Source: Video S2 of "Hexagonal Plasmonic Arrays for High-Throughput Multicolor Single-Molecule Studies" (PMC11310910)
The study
The authors make hexagonally packed aluminium "antenna-in-box" arrays (a bowtie nanoantenna inside each nanohole) and test them as fluorescence sensors in three colours. No cells are present.

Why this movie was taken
It shows one of three channels recorded quasi-simultaneously on one 32 × 32 array. Atto 488, Cy3 and Alexa 647, each at 5 µM, are fixed in an 80 nm PMMA layer; LED colours alternate frame by frame. Widefield, 60× water objective, 200 ms exposure, 1.67 frames per second per channel, about 60 s. Brightness is Cy3-channel emission. Top left: whole array with border markers (used for fabrication alignment or image registration), scale bar 5 µm; small circle, the chosen antenna. Top right: enlargement, scale bar 500 nm; circle, readout area. Bottom: normalised detection rate in that area against time (s); the full trace is always drawn, a dot marks the current frame, and orange segments were selected by the analysis software.

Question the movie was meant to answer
How does Cy3-channel fluorescence behave over time across the array and at one chosen antenna?

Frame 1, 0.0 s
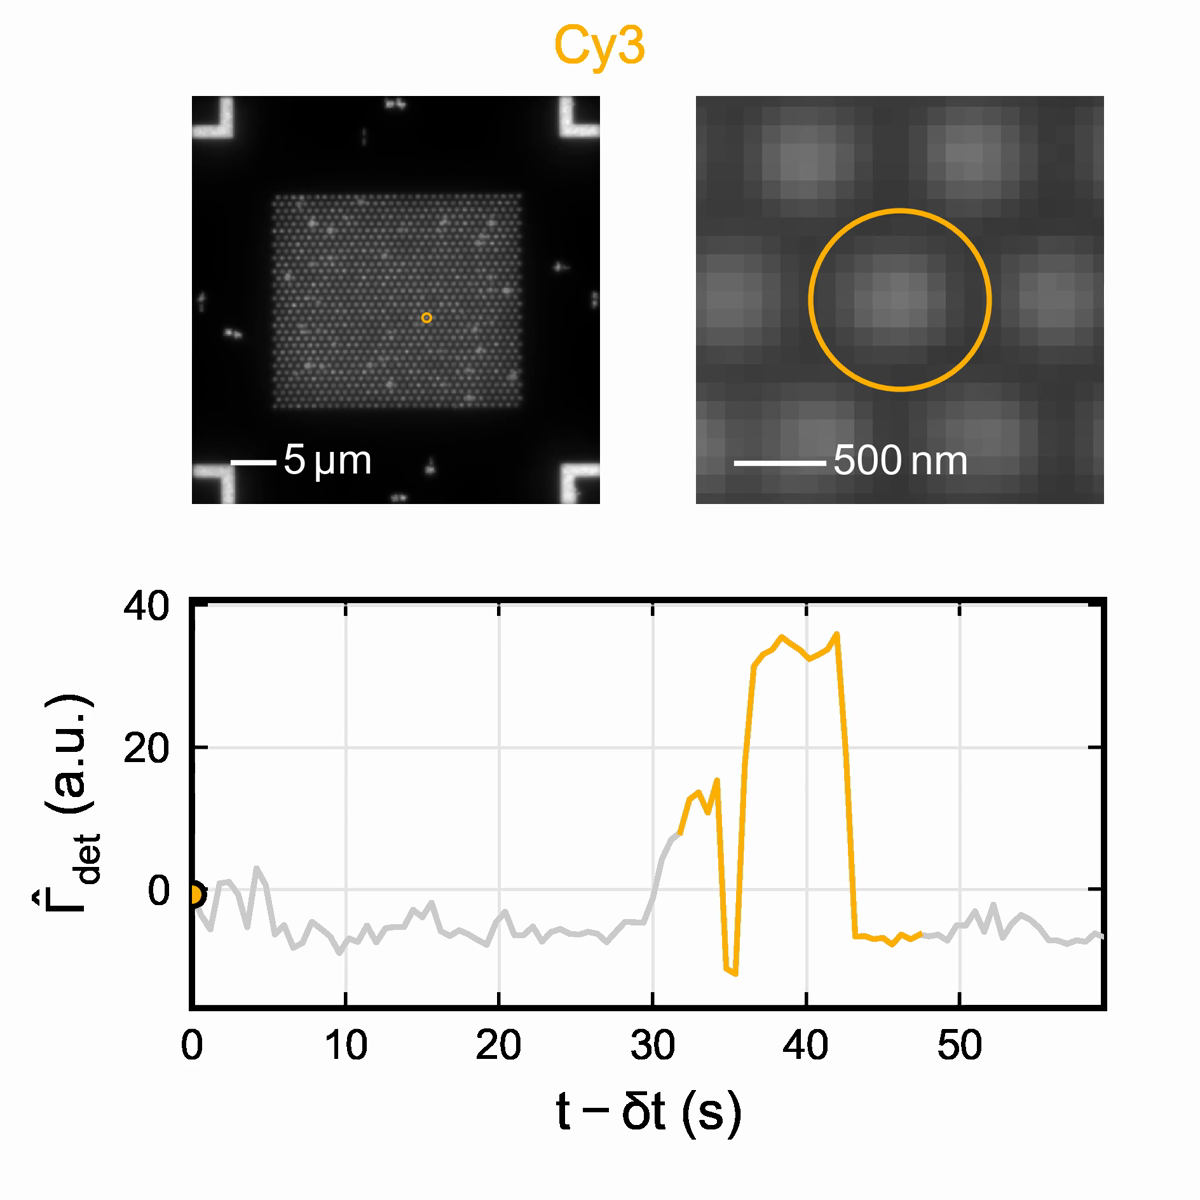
This system has no cells: its actors are single dye molecules, each held beside a metal nanostructure. Every site in the array is a nanohole in aluminium with a bowtie antenna inside. The metal screens out most dye beyond the holes, while the bowtie concentrates light in its gap and can alter the emission rate of a molecule there. At 5 µM, a gap tens of nanometres across should hold less than one Cy3 on average, so only some antennas should have a well-placed emitter. Because PMMA fixes the dyes, stepwise changes should mostly reflect photophysics rather than diffusion: Cy3 cycles between ground and excited states, may enter dark states, and eventually bleaches irreversibly. The recording probes these changes across many antennas in parallel.

At the start, nearly all boxes emit at a similar level, probably from several weakly enhanced dyes plus background. Many of the brightest features spill over more than one box and recur at the same places in the Atto 488 movie of this array, so they are more likely fabrication defects or pockets of trapped dye than single Cy3 molecules. The chosen antenna resembles its neighbours and reads near zero. That reading does not show that its gap is empty: the scale has negative values, so it is not absolute light, and related work from this field removes a fitted baseline before looking for single-molecule steps (PMC10173688). A steadily emitting dye could be absorbed into such a baseline.

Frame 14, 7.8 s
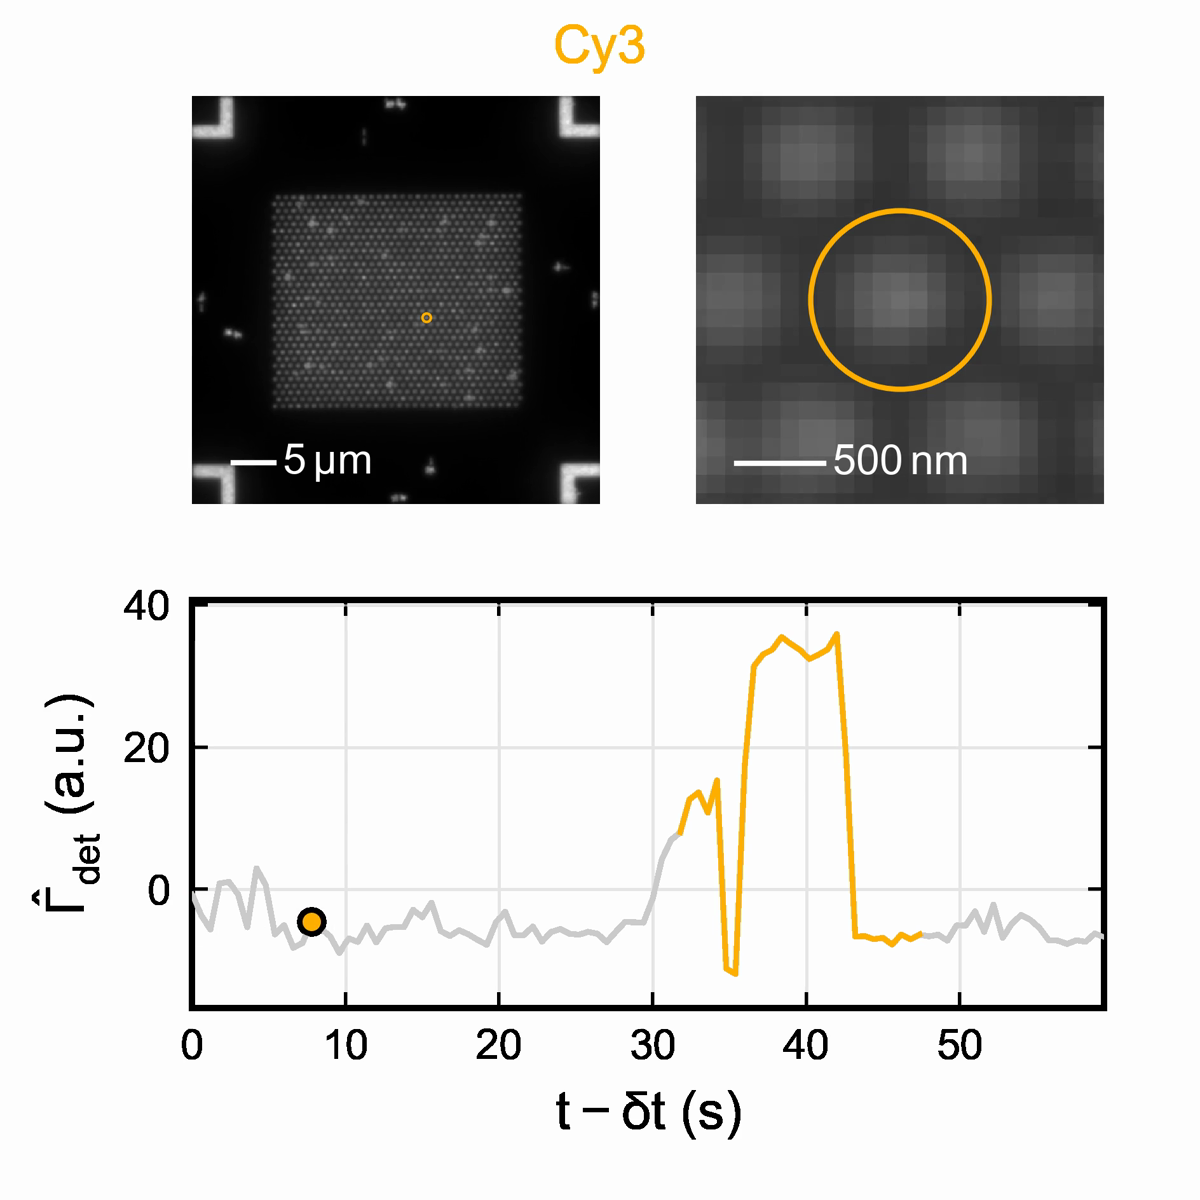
The array is losing Cy3 emission: its mean brightness has fallen by about 8%, in boxes and in the gaps between them. Gradual bleaching of the pooled dye is the likeliest cause, since about ten sites elsewhere also lose light in abrupt steps that a dimming lamp would not produce, though some loss of illumination could contribute. The brightest features persist.

The chosen antenna follows the decline. Its detection rate flickers between about −6 and +3 during the first 5 s, then stays mostly between −8 and −4, reading about −5 now. Between about 4 and 7 s the box loses some 7% of its light, more than its neighbours do, so a weakly coupled dye near it may have bleached or gone dark, but the drop is little larger than the flicker and noise could explain much of it.

The box still glows slightly more than its neighbours while reading below zero, so zero on this scale does not mean no light. The trace shows quick changes; it does not say how much steady emission sits underneath them.

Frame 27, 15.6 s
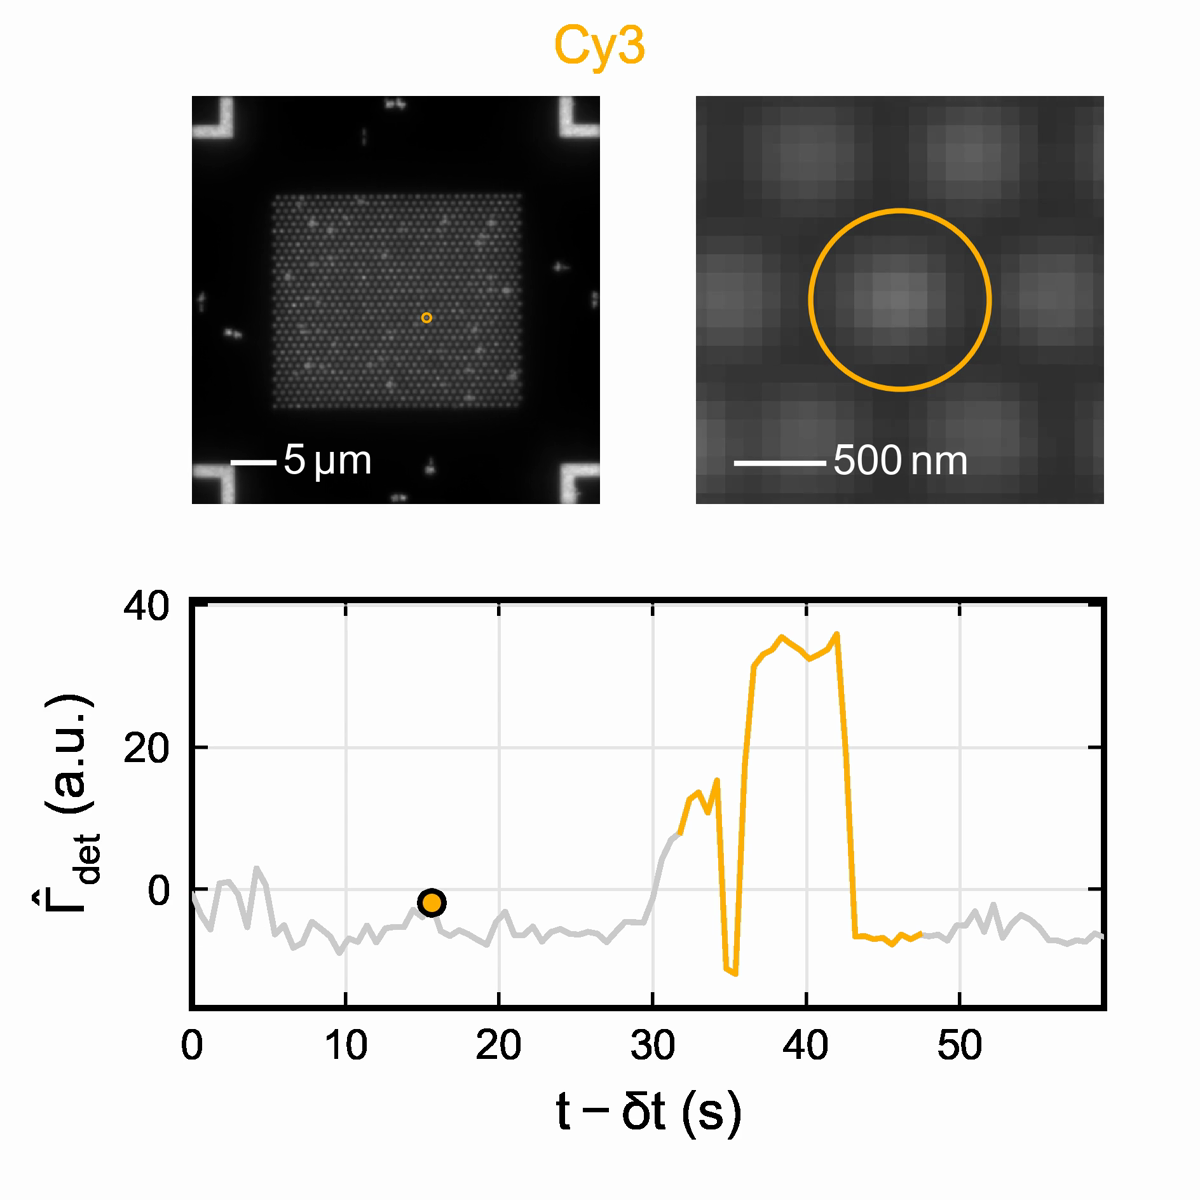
The chosen antenna holds its emission while the dye around it bleaches, so it begins to outshine its neighbours. Between 7.8 and 15.6 s the box loses only about 2% of its brightness, whereas the array loses about 7% and the nearest boxes about 8%; the box is now about 10% brighter than they are. A dye or dyes at this antenna that keep emitting steadily would do this, although how many there are and whether one sits in the gap cannot be told yet. The detection rate dips to about −9 near 10 s and climbs to about −2 now, a small rise no larger than the early flicker, so it is not a molecule clearly switching on.

Bleaching is visible as single losses as well as a general decline. The upper-left neighbour drops by about a tenth in one to two samples near 12 s and stays down, and a box elsewhere loses about a fifth of its light near 10 s. Such steps fit the loss of individual well-coupled dyes. Because the LEDs alternate, Cy3 has had only about 5 s of its own excitation light so far. The brightest features persist, which fits many emitters or fabrication defects.

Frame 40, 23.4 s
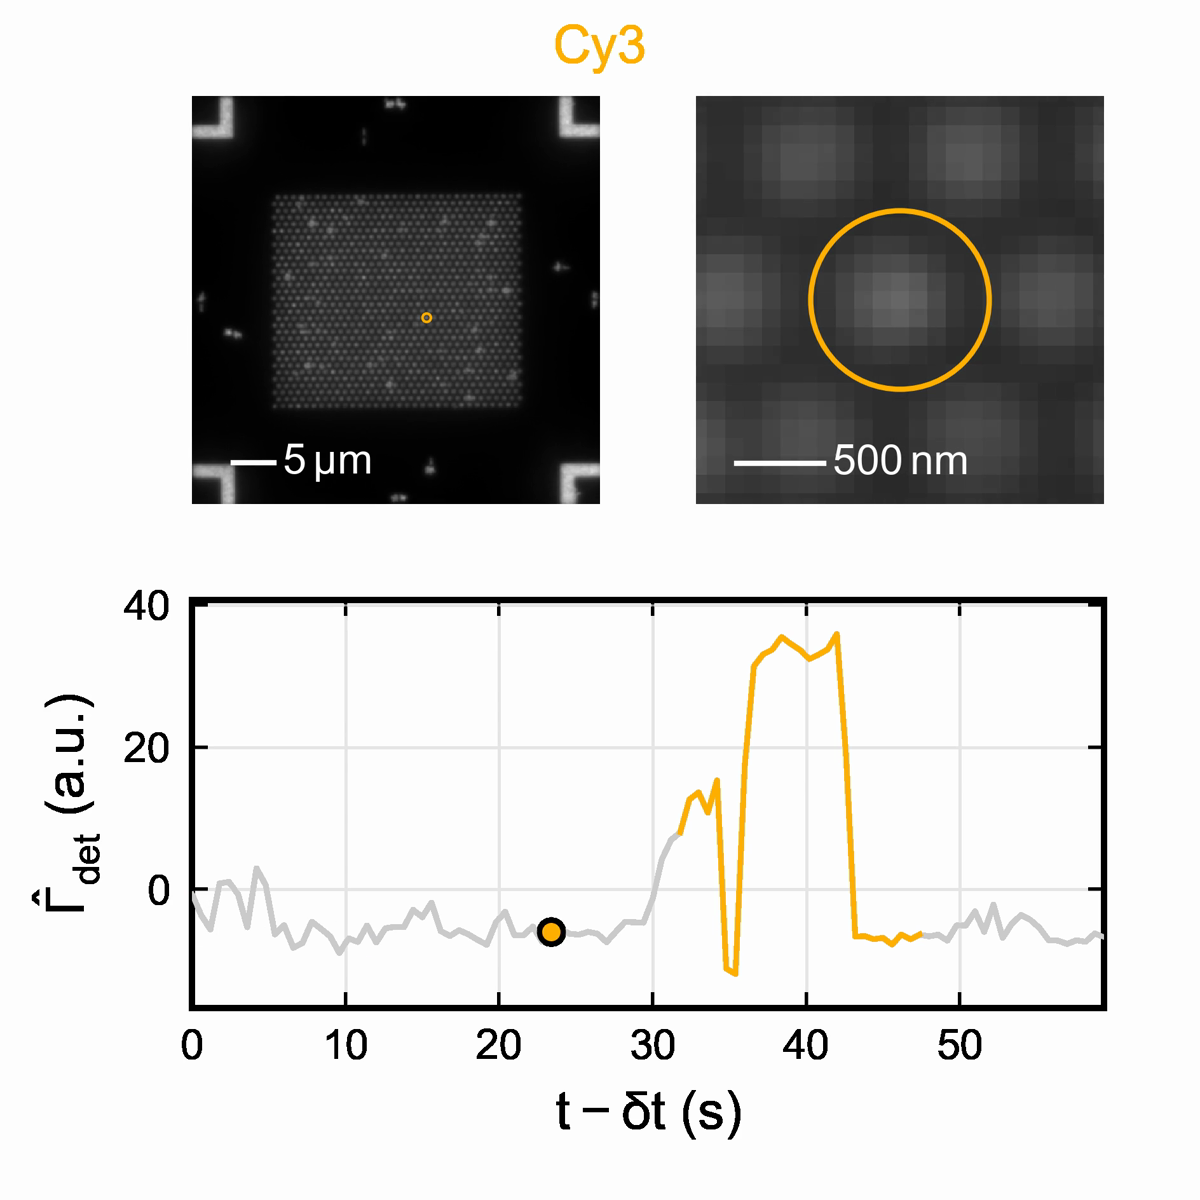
The chosen antenna stays brighter than its neighbours while everything dims slowly. Box, neighbours and array each lose about 5–6% between 15.6 and 23.4 s, and the box remains roughly 9% above the nearest boxes. It is therefore still emitting well, even though the detection rate stays mostly between −8 and −5, apart from one brief rise to about −3 near 20 s, and reads about −6 now. The rise at 15.6 s was gone by the next sample, which supports reading it as flicker.

The flat trace means that nothing switched quickly here, not that the gap is empty. Steady light from one well-coupled Cy3, from several weaker dyes, or from both would all read the same on this scale. The trace fluctuates less than in the first 5 s, perhaps because a weakly coupled dye that was blinking has gone dark or bleached, though chance would look the same.

Across the array about a fifth of the starting brightness is now gone, with a few more boxes elsewhere dropping in steps, so bleaching of the pooled dye continues.

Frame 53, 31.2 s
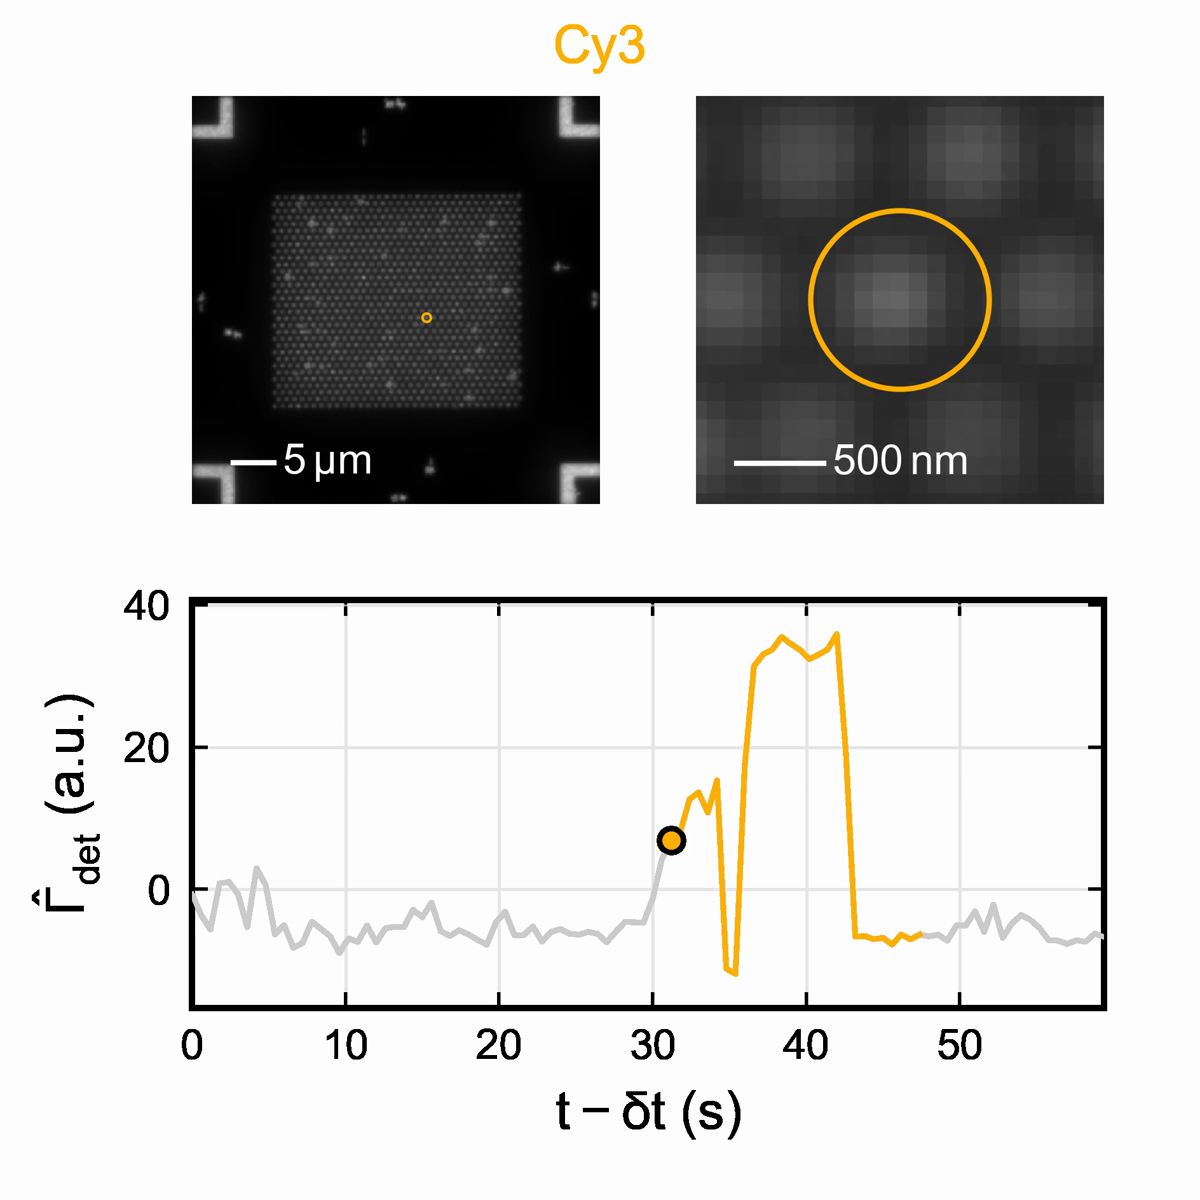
The chosen antenna goes on emitting at an almost constant level while the dye around it keeps bleaching; no clear switching-on is visible in the box itself. Its detection rate stays near −6 until about 28 s, edges to about −4.5, then climbs through −1.5 at 30.0 s to about +7 now. Yet the box's brightness over those seconds is flat to within 1–2%, when a rise of that size should have brightened it by about 7%. It stands out because it has kept its light, being about 10% brighter than its neighbours, which have dimmed slightly.

The ramp is therefore probably made mostly by the analysis: if a slowly fitted background is subtracted and that fit starts to fall, steady emission appears as a climb. A small real gain, about 1% near 30.6 s, cannot be excluded. There is no need to invoke slow reorientation of the dye or relaxation of the PMMA to explain it.

Real switching looks different. A box elsewhere in the array turns on abruptly at about 25–27 s, within one or two samples, as expected for a Cy3 leaving a dark state. The array as a whole has now lost about a quarter of its starting brightness.

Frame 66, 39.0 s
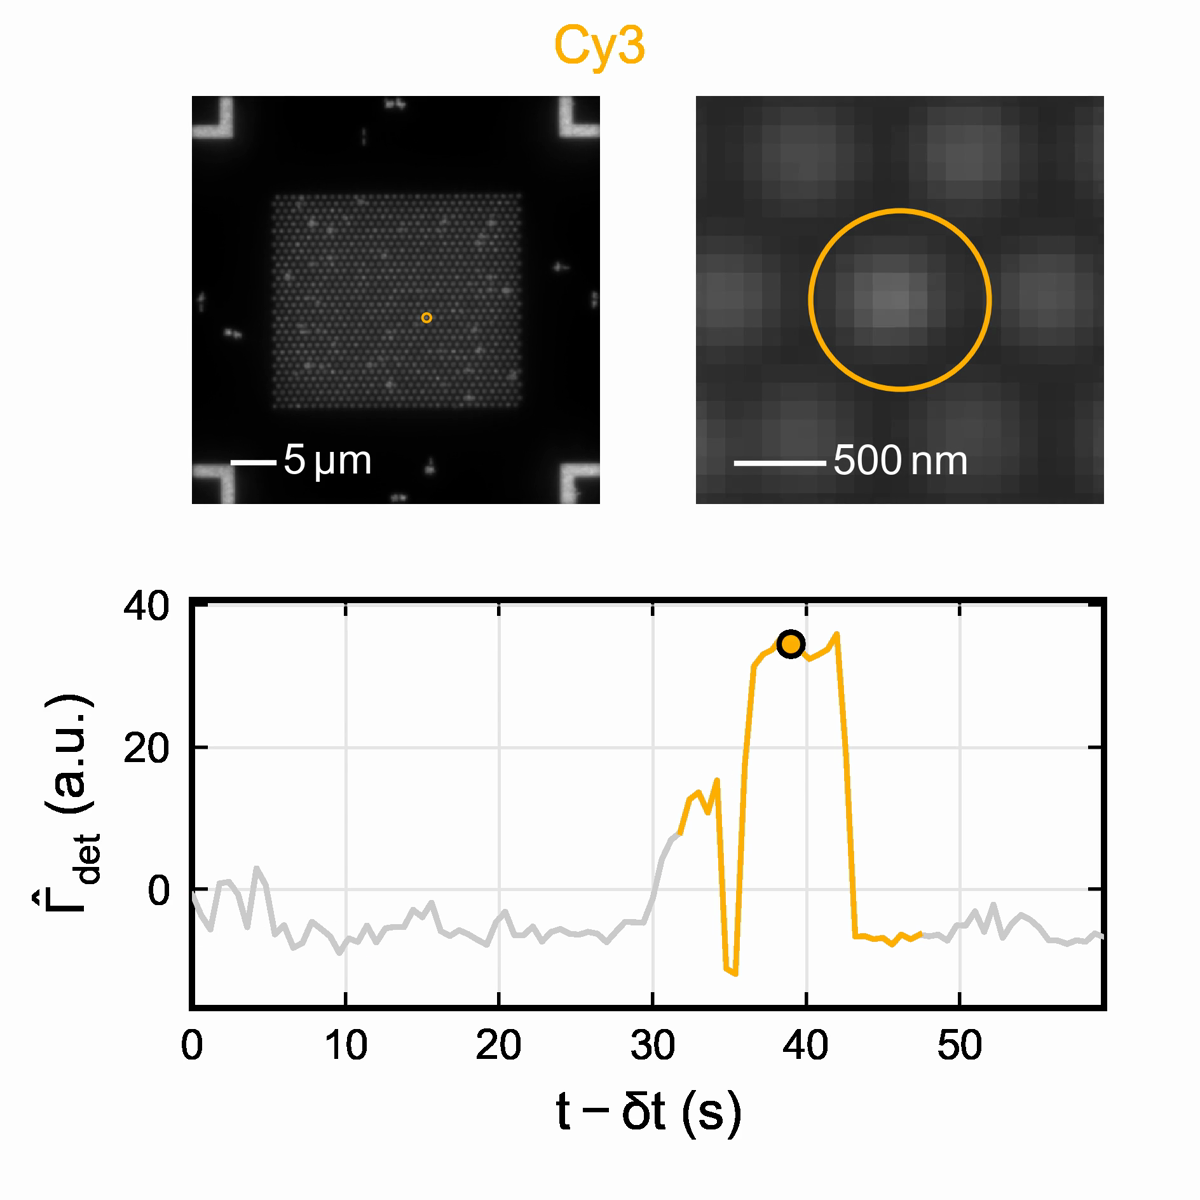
The chosen antenna switches off and then back on, so its emission was lost reversibly rather than by bleaching. The trace levels off at about +11 to +15, then drops to about −11 within one sample at 34.8 s and is still near −12 at 35.4 s. In those two samples the box loses about 18% of its light, leaving it some 11% dimmer than its neighbours. The rate then rises through 17 to 31 by 36.6 s and settles near 33 to 35, with the box now about 16% brighter than its neighbours. They show no matching change, so the switching is local.

Such an abrupt loss and recovery fits one strongly coupled Cy3, or dyes acting as one, entering and leaving a dark state for about 1.2 s. The dip also reveals how much light this emitter had been giving: the box had not been as dim as this at any earlier time, so the quiet low readings before 28 s almost certainly included an emitter, probably this one, already on.

The second level is only modestly brighter than the first. The step down takes away about two-thirds as much light as the step up restores, partly because the box had dimmed slightly just before the drop. A changed orientation or environment could do this, as could a second emitter. The intermediate value of 17 may be a switch partway through an exposure.

